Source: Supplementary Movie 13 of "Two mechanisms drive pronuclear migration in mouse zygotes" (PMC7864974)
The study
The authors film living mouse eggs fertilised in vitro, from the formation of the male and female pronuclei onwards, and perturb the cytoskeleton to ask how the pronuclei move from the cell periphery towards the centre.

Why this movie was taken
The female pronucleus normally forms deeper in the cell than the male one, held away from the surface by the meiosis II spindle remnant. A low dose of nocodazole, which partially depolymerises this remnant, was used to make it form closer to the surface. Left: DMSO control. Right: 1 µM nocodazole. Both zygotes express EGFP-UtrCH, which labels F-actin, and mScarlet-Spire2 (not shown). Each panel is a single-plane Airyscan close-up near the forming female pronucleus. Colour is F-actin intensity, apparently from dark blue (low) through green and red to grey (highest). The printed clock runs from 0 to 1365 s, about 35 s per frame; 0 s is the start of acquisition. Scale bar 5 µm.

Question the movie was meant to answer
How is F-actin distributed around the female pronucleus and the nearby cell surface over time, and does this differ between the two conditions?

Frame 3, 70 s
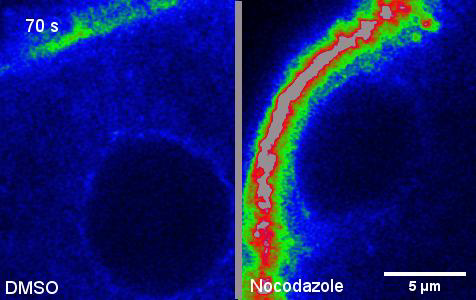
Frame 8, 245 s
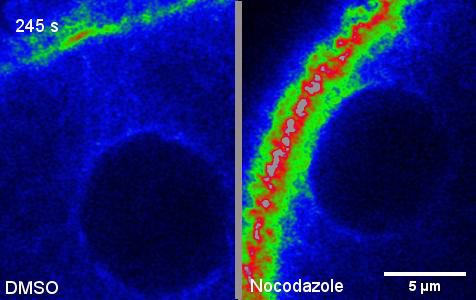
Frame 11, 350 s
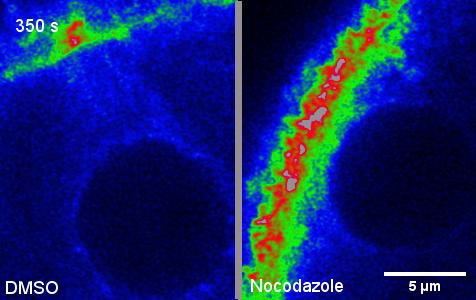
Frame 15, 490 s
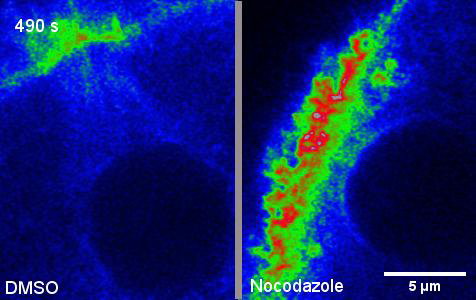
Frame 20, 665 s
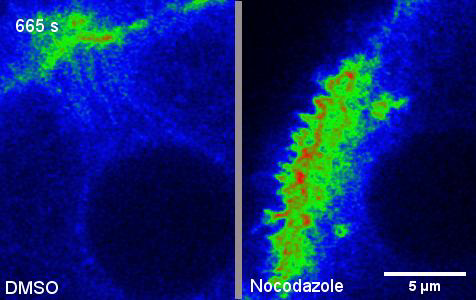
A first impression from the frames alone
The cap surface changes from smooth to projecting before the pronucleus separates. At 0–70 s the outer edge is smooth and the densest F-actin lies almost at the surface. From about 140 s a moderate F-actin layer appears outside the dense core, which becomes buried mid-cap. Irregular projections are clear by 350–420 s, while the pronucleus is still about 2 µm away, and become a comb at 595–700 s. Thin faint threads extend further at 840–980 s. Chromatin-induced caps are known to lack microvilli, so loss of this surface character before the gap opens would argue that the cap's polarity changes before distance does. Inference: the signal may decline on a cell-cycle timer, for example as the envelope matures, with retreat following. Oblique sectioning could also broaden and roughen the edge.

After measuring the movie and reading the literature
Smooth egg actin cap roughens, margins first
In one drug-treated mouse egg the smooth actin-rich bulge over the forming female pronucleus flattens, gains an outer actin layer and roughens from its margins towards its middle, but a single image plane cannot tell a true surface change from a shift in viewing plane, nor show that cell polarity changes before the pronucleus moves.

The decisive tests are missing: the film is a single plane set at the pronuclear centre, with no membrane marker, polarity sensor or blocked-movement control. What follows describes one zygote.

When the female pronucleus forms near the surface, it lies under a cone-like actin cap. The first reader saw the outside of this cap change from smooth to projecting. That is correct in 1 of 1 nocodazole zygote. The dense actin lies 1.1-1.7 um beneath the faint outer edge in the first three frames and 2.75 um beneath it by 140 s. Outer roughness climbs unevenly from 0.08 to 0.32 um by 525-700 s, when a comb is visible; dimming and noise do not reproduce this.

A new test changed my reading. Roughness begins at the cap margins, which are rough from the first frames, and reaches the middle last, at about 315 s. This fits a smooth domain that shrinks inward, as the source describes for the contracting Spire2 ring of the male cone. It fits equally an image plane drifting towards a rough margin. Cytoplasmic texture stays steady, so there is no gross defocus, but drift in depth is not excluded, and the outer edge is blurred when the new layer appears.

The order of events depends on the reference. Distance from the pronucleus to the outer edge grows from 140-175 s, yet at first only because the outer layer thickens. Distance to the dense core stays flat until 210 s and rises from about 245 s. The outer layer therefore precedes retreat from the core, which favours the reader; mid-cap projections do not. Flattening precedes both. Polarity was not measured, so "polarity before distance" remains untested.

No other movie forms a comb (0 of 2). Movie 8, a male cone in a Spire2-expressing zygote, shows a separate outer band that merges as the cone flattens, with roughness depending on threshold. Movie 7, without Spire2, stays smooth while its pronucleus leaves. A comb is thus not needed for departure, and Spire2 or nocodazole may contribute.

The source prints the toothed edge in Fig. 6h, while its text speaks of flattening and inner patches. Caps of this type are known to lack microvilli and cones to regress by pronuclear formation; protrusions are known to ring the smooth region. The likeliest reading, an inference, is ordinary cap dissolution with projections closing in from the margins. My search covered open papers only; older electron microscopy may already show it.

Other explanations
(a) Plane or patch change, smooth cap to rough margin (about 40% as main cause). For: single plane; largest frame difference is frames 1 to 2; outer edge blurred at frames 4-9; margins rough from the first frames and mid-cap last, which removes my earlier argument that all bands changed alike; fitted radius rises 3.3 to 4.4 um by frame 9, though growth also does this. Against: fine cytoplasmic texture is steady (0.052-0.064), so no gross defocus, but this cannot detect axial drift; late projections are sharp and in profile. My nuclear-rim focus test returned no values.
(b) Display, threshold or bleaching (about 5%): dimmed-noise control and relative thresholds argue against.
(c) Spire2 expression or nocodazole as contributor (about 30%, not exclusive): comb in 1 zygote with both, partial change in 1 with Spire2, none in 1 without either; Movie 7 also starts flatter with a larger pronucleus.
(d) Cell-cycle or Ran timer upstream of both: untested, at most 10%.

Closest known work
Nearest: PMC7864974 (source, opened), same zygote in Fig. 6h; flattening, retreat and patches reported, Spire2 ring contraction reported for the male cone; left over: the outer layer and margin-first roughening. PMC2746308 (opened, relevant passages): chromatin-induced cortical domain free of microvilli, cones regress by pronuclear formation; no live record of projections returning. PMC8404465 (opened, relevant passages): smooth region over maternal chromosomes bordered by a ring of lamellipodia-like protrusions; earlier stage, no cap dissolution behind a pronucleus; its ring could supply the margin projections here. PMC8963852 and PMC3690527: search results only, not opened.

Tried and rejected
Absolute thresholds fail after about frame 22. Dark-area segmentation of the pronucleus leaked or missed; circle fits replaced it but are poor in frames 4-10 and unreliable after 25. Mid-line straightening failed late. Lateral texture rose only from about 0.11 to 0.17-0.20. Nuclear-rim sharpness gave no values. Movie 8 roughness is inconsistent across thresholds: 0.06-0.09 to 0.13-0.19 um over the first 700 s at the 0.35 level apart from a first value of 0.108, later 0.30-0.41 with failed frames; at 0.5 it jumps to 0.25 at 87-145 s, where the contour may mix core and outer band; one early outlier of 0.58. Its core already lay 2.2 um deep at 0 s and rose and fell thereafter, so it does not copy the nocodazole sequence. General need for a comb in pronuclear release rejected on Movie 7 (0.06-0.14 um throughout).

